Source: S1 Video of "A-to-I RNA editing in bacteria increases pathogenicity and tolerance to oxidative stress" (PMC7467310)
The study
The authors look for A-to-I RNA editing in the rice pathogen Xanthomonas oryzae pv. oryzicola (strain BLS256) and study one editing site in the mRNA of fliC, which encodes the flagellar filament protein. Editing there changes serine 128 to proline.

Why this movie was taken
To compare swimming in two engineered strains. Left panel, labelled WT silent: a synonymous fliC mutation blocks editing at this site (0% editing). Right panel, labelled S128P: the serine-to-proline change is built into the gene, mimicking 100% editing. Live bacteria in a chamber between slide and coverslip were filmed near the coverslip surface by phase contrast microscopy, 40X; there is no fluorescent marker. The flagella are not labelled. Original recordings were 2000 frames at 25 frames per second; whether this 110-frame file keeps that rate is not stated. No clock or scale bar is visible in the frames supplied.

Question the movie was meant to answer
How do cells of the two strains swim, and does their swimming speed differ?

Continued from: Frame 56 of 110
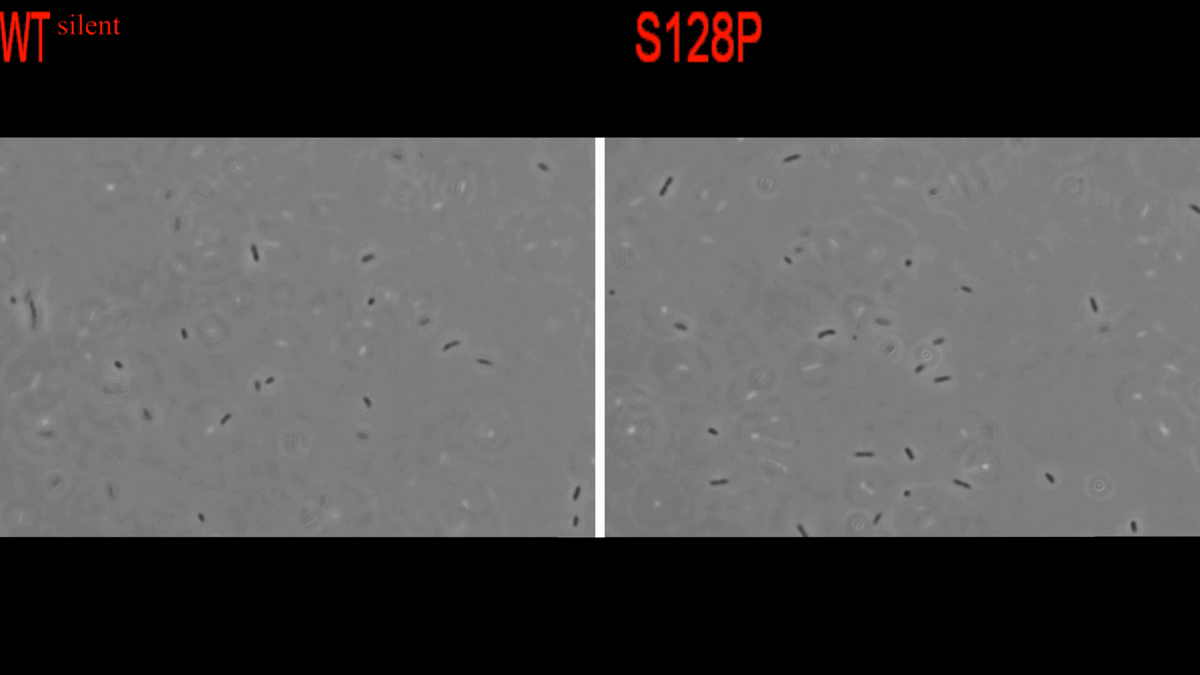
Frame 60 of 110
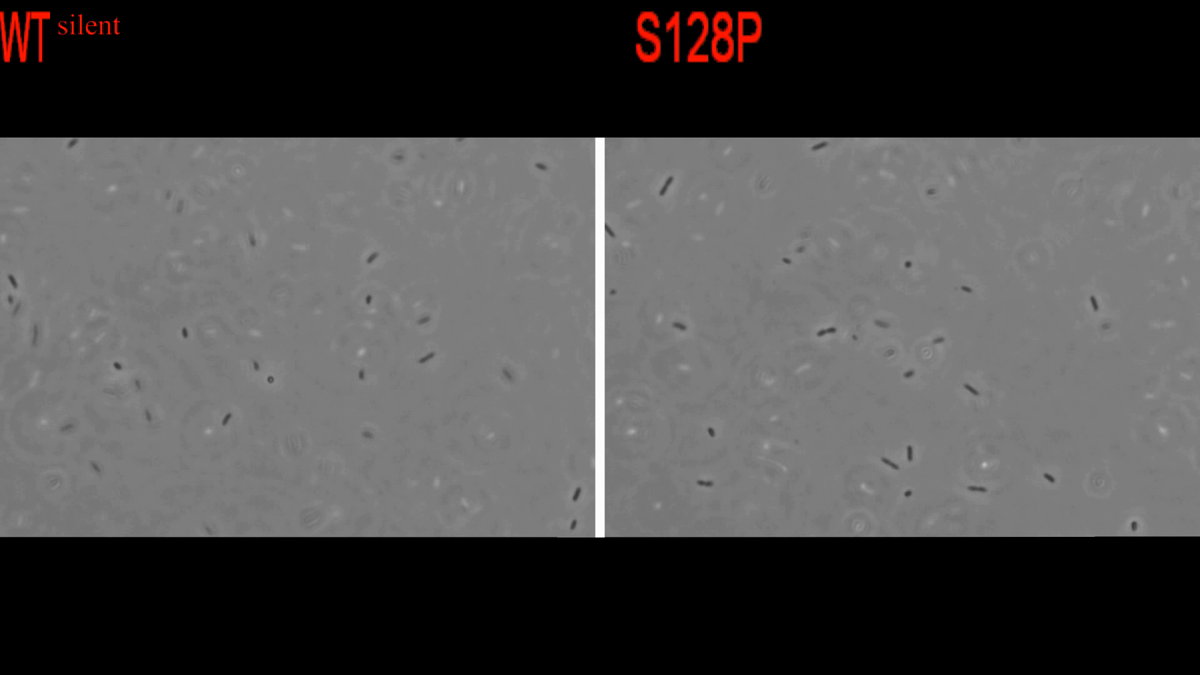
Thrust pulls apart the blurred WT silent cells that had converged at the left edge: one sharpens as it moves up and outward, leaving at least two fainter cells behind, so they overlapped without lasting adhesion. Lower down, an apparent single blurred cell resolves into two, with one moving up-left, again favouring crossing or brief contact over division.

The two oppositely moving WT silent swimmers keep separating. The leftward one stays crisp, while the rightward one bends downward and blurs, probably leaving the coverslip plane. A short rod farther left becomes a ringed dot, probably tipping end-on by swimming vertically or pivoting at a stuck pole.

In S128P, two rightward swimmers bend down, clockwise, while one heading down-right levels out, anticlockwise, still consistent with wall drag acting in both senses. An upright rod mainly pivots in place, perhaps tethered.

The clearest swimmers cover roughly one and a half to two body lengths in both strains, so these tracks still show no speed difference.

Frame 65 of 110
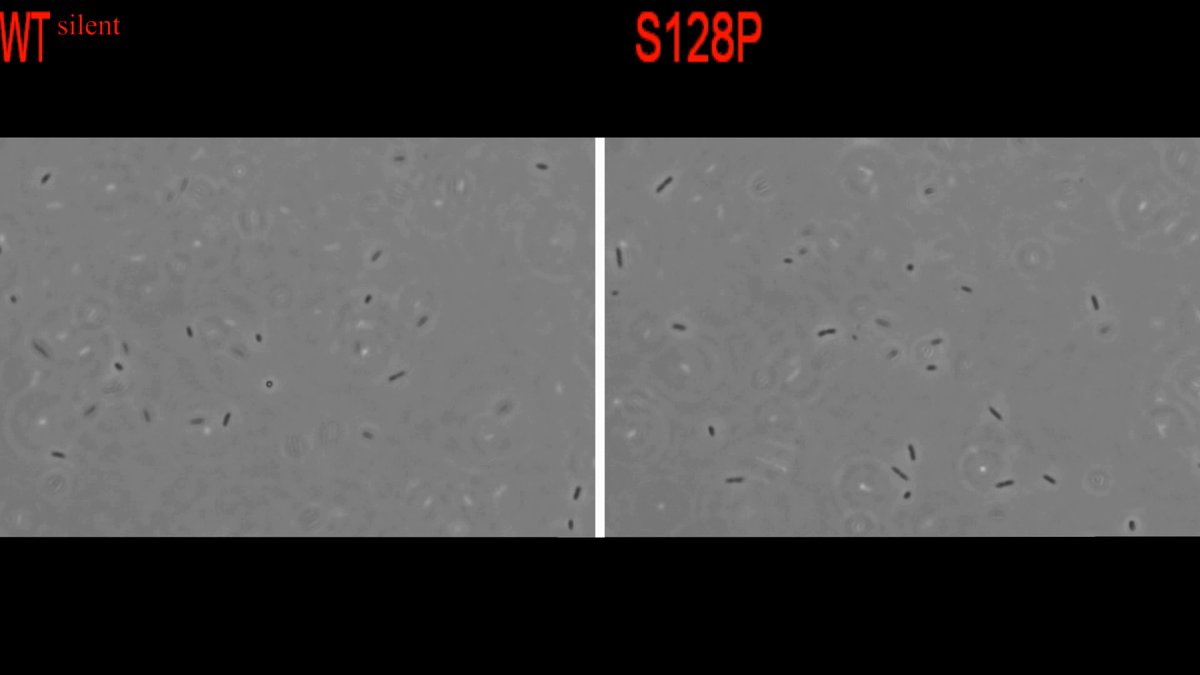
Thrust moves the WT silent cells at least as far as the S128P cells this time, so S128P's slight lead in some earlier notes was probably sampling. WT silent's clearest swimmers, including one crossing the upper left corner down-left, cover about two to three body lengths; S128P's cover about one and a half to two.

WT silent swimmers also change depth. One near the lower left sharpens while bending anticlockwise from up-left to left. Near the ringed dot, one cell fades as another comes into focus. The dot barely moves, favouring a cell tethered by one pole over vertical swimming. Nearby, one cell passes close beside a stationary rod without sticking, while another sharpens on its way toward a different stationary rod; contact is not yet clear.

In S128P, the rod at the left edge turns clockwise, from down-right to straight down, while a rightward swimmer low in the panel tips upward, anticlockwise. Both senses therefore persist, still consistent with wall drag.

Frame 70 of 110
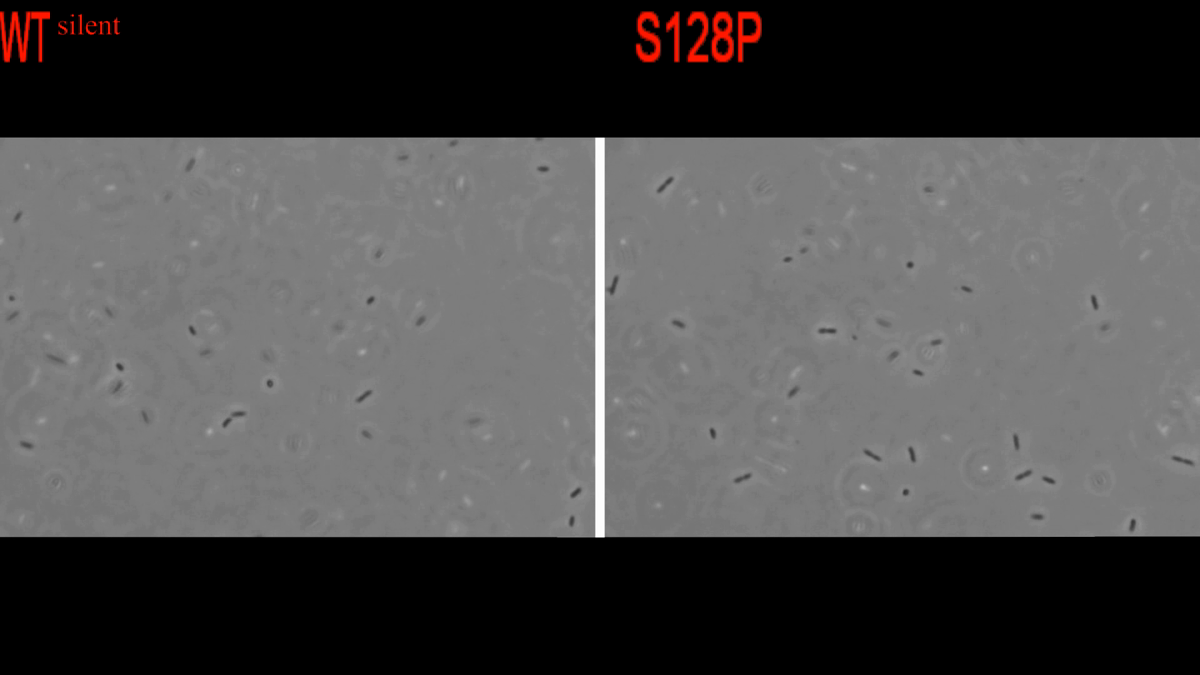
A WT silent swimmer's thrust carries it into the stationary rod it was approaching: it comes in from the left, overlaps the rod, and now lies mostly on the far side. The rod tips from steep to diagonal, so the swimmer probably brushed it or stirred the fluid around it, turning a rod perhaps anchored at one point. This settles last time's unclear encounter as contact or very close crossing, much like those in S128P, but the two still overlap, so release isn't shown. Nearby, the ringed dot fills in without travelling, as a tethered cell wobbling in tilt or height would.

In S128P, the rod that had been bending clockwise as it swam right and down has reversed its motor, its second reversal: it stops beside an upright neighbour, then backs up-left along its own axis and begins to flatten anticlockwise, so its curvature again flips with swimming direction. The left-edge rod continues clockwise, now down-left, and a descending cell steepens clockwise toward two neighbours. The sustained left-edge arc again favours wall drag over random reorientation.

Clear swimmers cover about two to three body lengths in WT silent and about two in S128P, so the ranges still overlap.

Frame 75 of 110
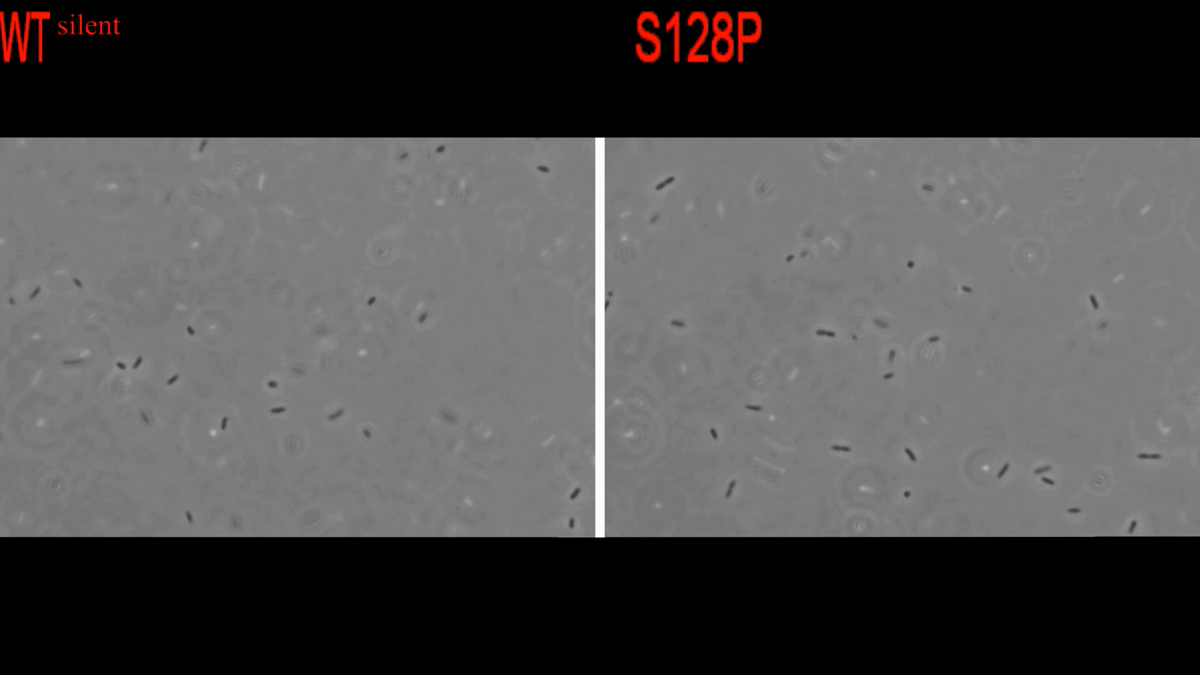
The WT silent swimmer has enough thrust to clear the rod it overlapped: it continues rightward, leaving an open gap, and levels out. The rod stays behind and swings back toward its earlier steep angle, as a cell held at one point would after being brushed or stirred by passing flow. That supplies the release missing last time. The ringed dot becomes a short oval without travelling, supporting a tethered, tilting cell. Three blurred WT silent cells sharpen as they swim down-left, up-left and up-right, so several are probably approaching the coverslip independently.

In S128P, two swimmers flatten from up-left to left, anticlockwise, while another turns from down-left to left, clockwise, still fitting wall drag in both senses. The descending cell continues clockwise to down-left as one of its two neighbours moves up-right and fades.

Clear swimmers cover about two to three body lengths in WT silent and one and a half to two and a half in S128P, so the ranges overlap.

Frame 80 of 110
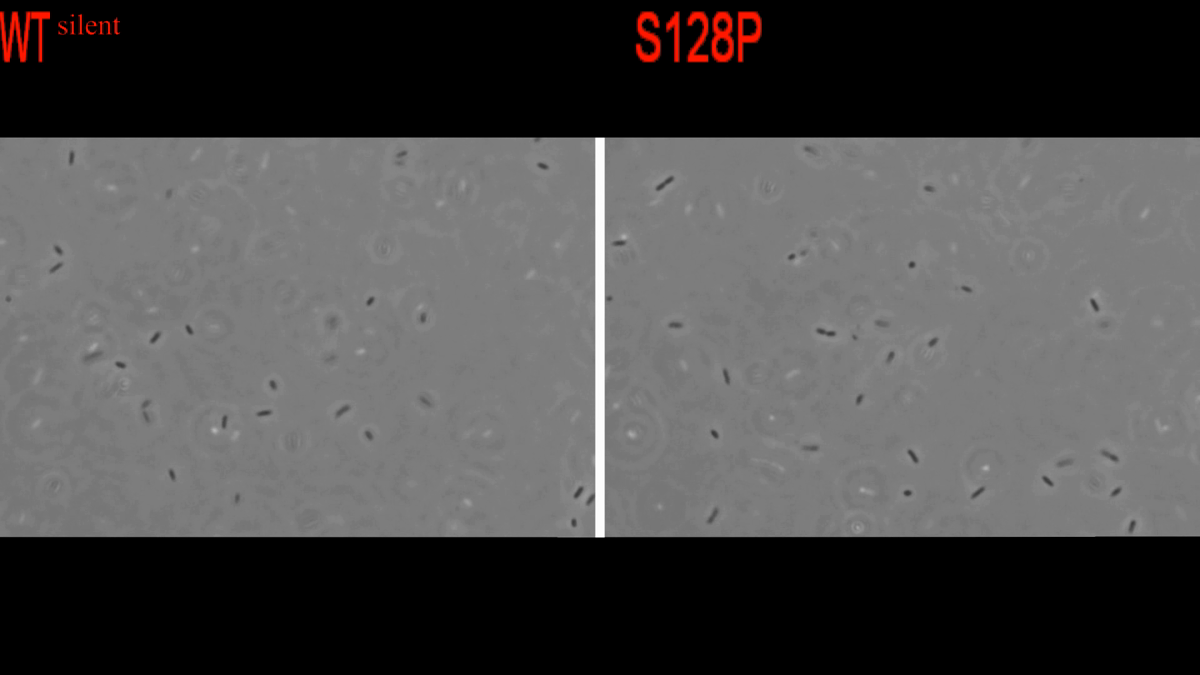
Two WT silent motors have probably reversed. The swimmer that had cleared the tethered rod barely advances, then backs up by about a body length, its body staying nearly level throughout. To its right, a cell that had been swimming steadily down-left stops at almost the same moment and backs up-right, again keeping its axis. A tight turn would have swung these rods around, so reversal fits better. Just above the first, the short oval cell, formerly the ringed dot, swings from level to steep without travelling, as expected of a tethered cell.

Other WT silent swimmers converge: two near the left edge approach into a V, another reaches a blurred stationary rod while losing sharpness, and one near the top closes on a stationary cell. Release isn't shown yet.

In S128P, the rod that had reversed keeps backing left, now level and blurring. Three swimmers turn clockwise, one from left to steeply upward, while one near the lower edge bends anticlockwise from right to up-right, so wall drag in both senses still fits.

Clear swimmers cover about two to three body lengths in both strains, showing no speed difference.

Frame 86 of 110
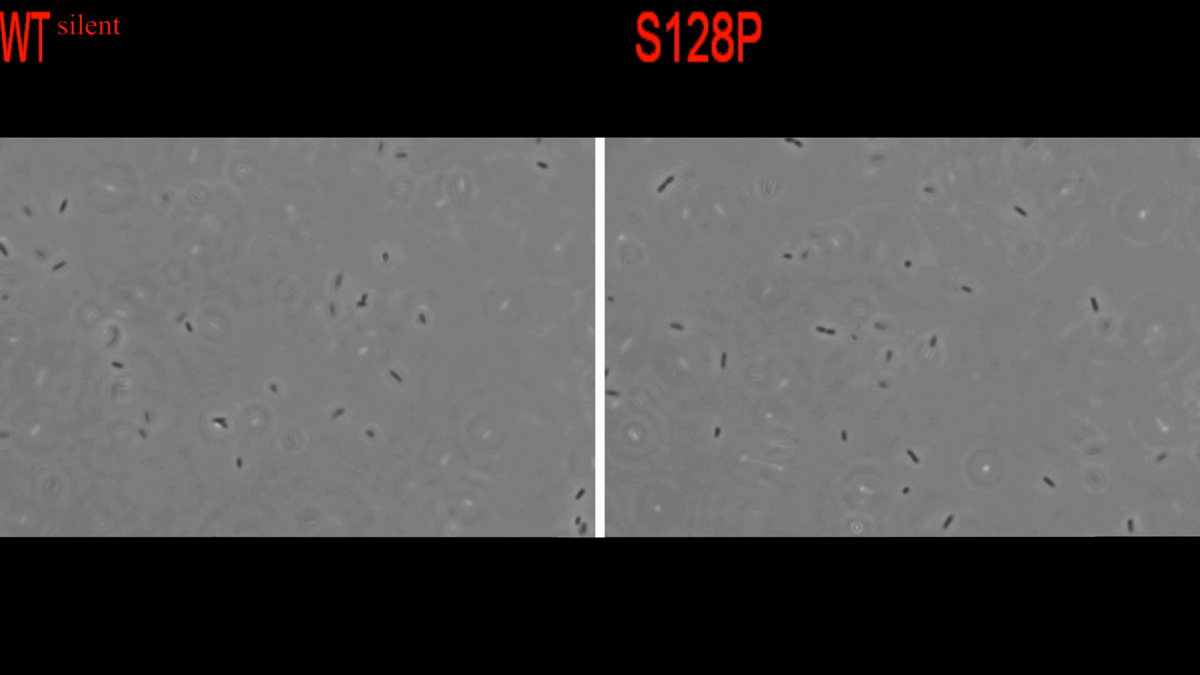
The WT silent swimmer that reversed keeps thrusting the other way, retracing its path leftward for about two to three body lengths until it overlaps the tethered rod it had cleared. Its body stays nearly level, strengthening the case for motor reversal over a tight turn. The rod swings from steep to nearly level as they meet, showing again that it can be turned at its anchor. The second WT silent cell that had backed up-right switches once more and moves back down-left, blurring, so one motor can switch twice within a short stretch.

The left-edge V opens as one cell leaves up-left while its partner advances a little, stops and backs down-left along its own axis, probably another reversal; they did not stick. Near the panel's middle, a cell comes into focus and joins a dark neighbour as a bent pair, while a blurred rod curves upward and becomes ringed, probably leaving the focal plane.

In S128P, two descending swimmers steepen anticlockwise, while an upward swimmer turns slightly clockwise, so both senses persist. Another runs up-right about three body lengths and fades.

Clear swimmers cover about two to three body lengths in both strains, leaving speed unresolved.

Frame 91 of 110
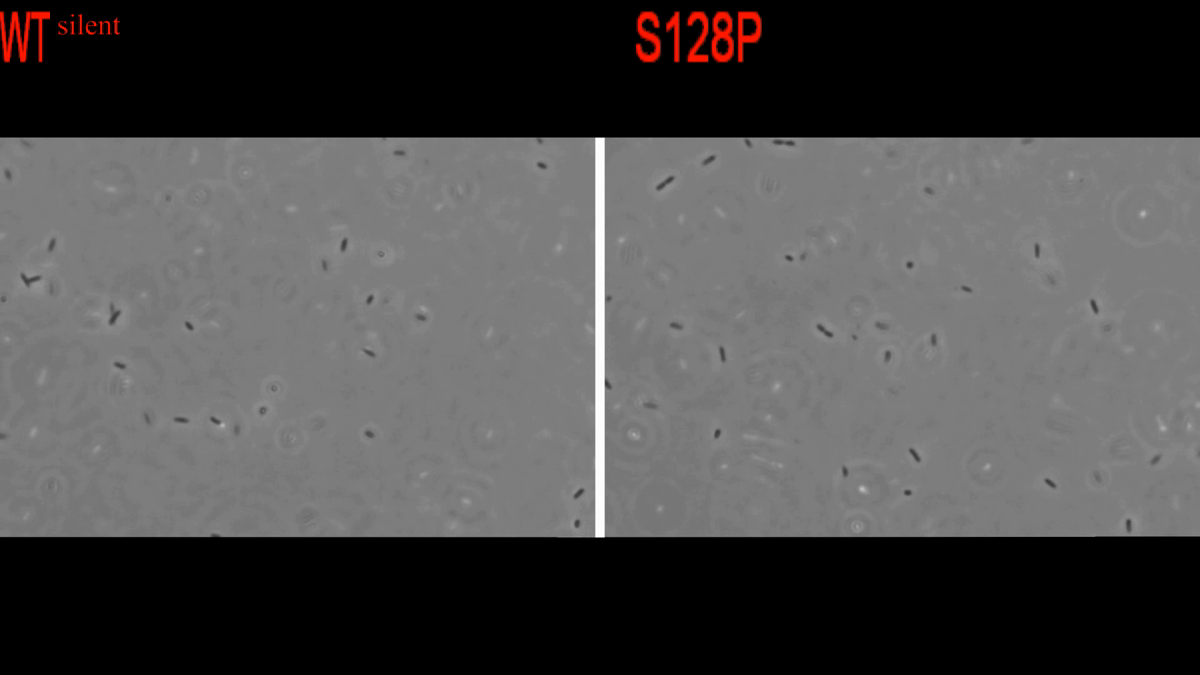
The WT silent motor that reversed keeps running the other way, and its thrust carries the cell past the tethered rod a second time. It leaves leftward at a steady pace with its body level, while the rod stays behind, now diagonal. The rod has again been turned without being carried off, so it is probably anchored at one point, and neither meeting led to adhesion.

An S128P motor now reverses too: the fading cell that had run up-right stops, then backs down-left along the same line, its axis unchanged, sharpening as it returns. In S128P also, a swimmer steepens clockwise from down-right to straight down, another runs straight down, and one near the left edge moves right and blurs.

In WT silent, the ringed cell I thought was leaving the plane now shows as a sharp upright rod, with a fainter cell crossing it, so its loss of focus was probably a brief excursion. Near the left edge, the partner from the earlier V, still backing down-left, meets an incoming cell as a new V. Near the middle, two neighbours swim upward as another moves up-left, flattening anticlockwise.

Clear swimmers cover about two and a half to three body lengths in WT silent and about two and a half in S128P, showing no speed difference.

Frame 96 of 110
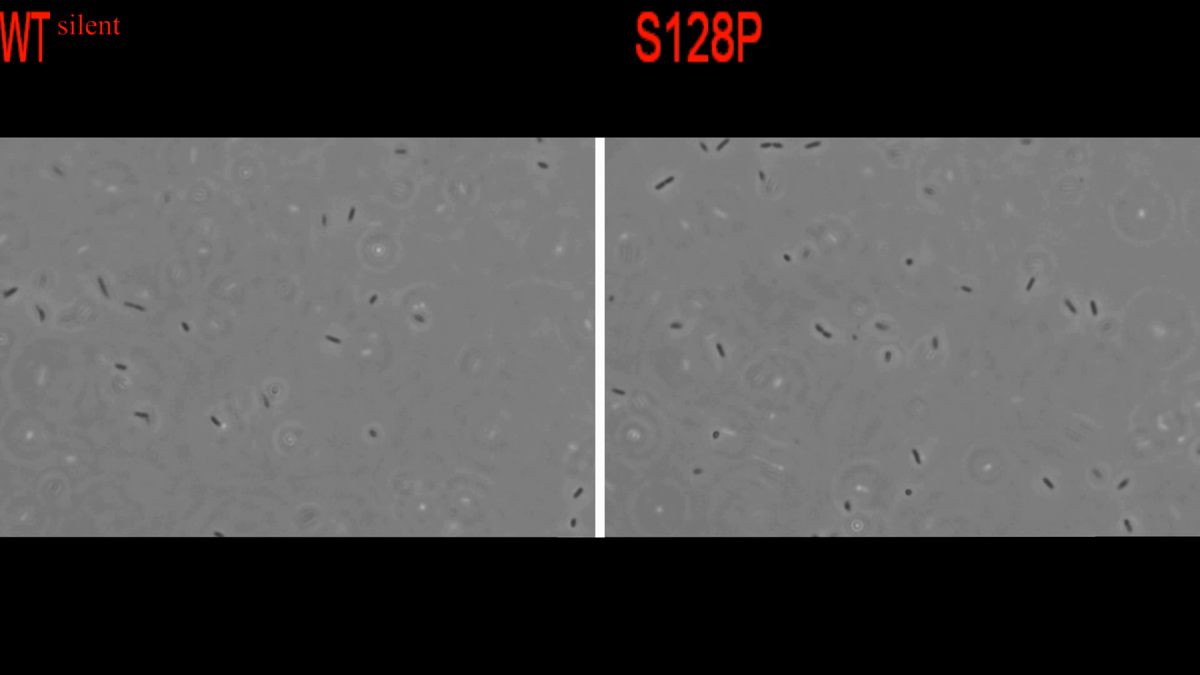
Flagellar thrust frees both crossed WT silent pairs. The new left-edge V crosses and opens, with one cell heading left and the other down-right until it overlaps a blurred neighbour. The pair next to it splits up-left and rightward, the latter cell bending clockwise to down-right. Neither pair stuck, so crossing or brief contact again fits better than division.

The reversed WT silent motor is still running the other way: its cell keeps a steady leftward pace for about two and a half body lengths and now overlaps a faint, nearly stationary cell. The rod it passed twice stays put and steepens, supporting a tether.

In S128P, one descending cell swings clockwise to down-left while its faint neighbour sharpens and heads down-right beside a stationary rod, so depth and curvature vary between cells sharing the same fluid.

Clear swimmers, including a steady down-left S128P cell, cover about two to three body lengths in both strains, so no speed difference shows.

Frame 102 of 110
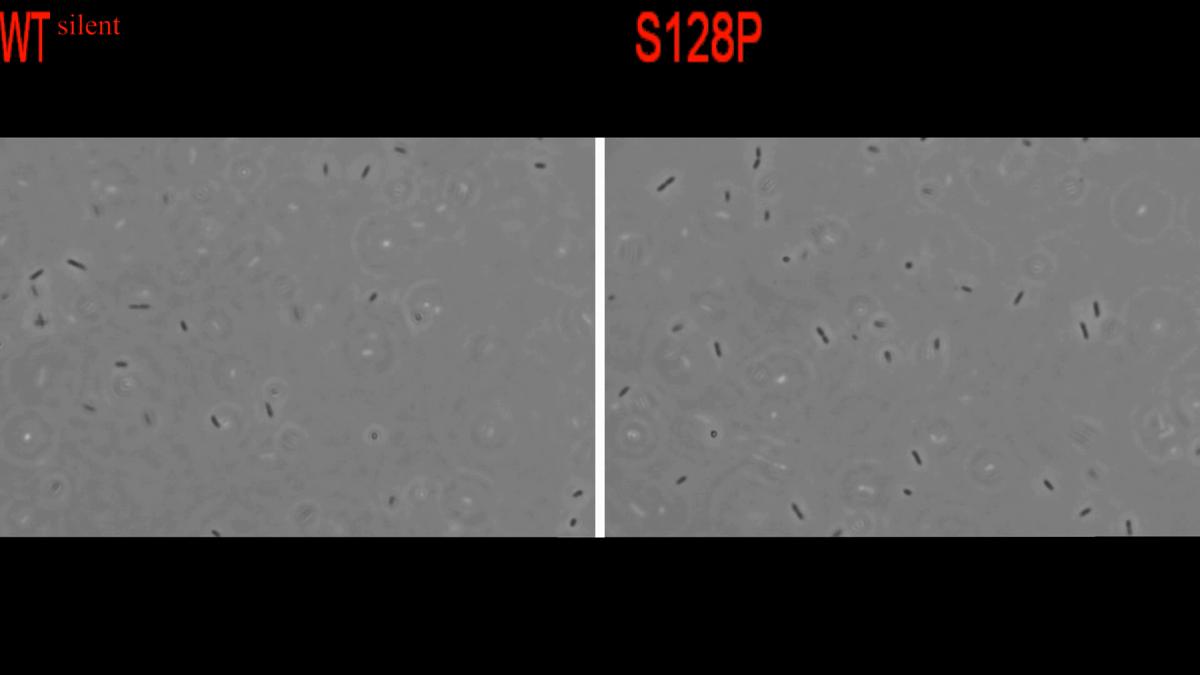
Flagellar thrust carries the reversed WT silent swimmer clear of the faint cell it overlapped. It keeps swimming left about three body lengths and then blurs, so the motor reversal is sustained and this contact did not hold either. At the left edge, the L-shaped pair also separates as the upper cell fades and its partner shrinks to a compact, cross-like form, perhaps tipping end-on or overlapping another cell. The cell that had headed rightward from the neighbouring pair now barely advances and swings level, so it may be caught on the glass.

In S128P, the cell that had arced clockwise from rightward to down-left stops and starts back up along its own arc, a motor reversal. Another descending swimmer steepens clockwise and passes below its stationary neighbour without sticking. A short cell near the left edge swims left and down, then stalls. Near the top, two end-to-end rods swing anticlockwise from horizontal to upright as a unit. Unlike the earlier crossings, these could be unseparated daughter cells, though brief contact is possible.

Two WT silent cells swim upward side by side. The clearest swimmers cover about three body lengths in both strains over this slightly longer interval, so no speed difference shows.

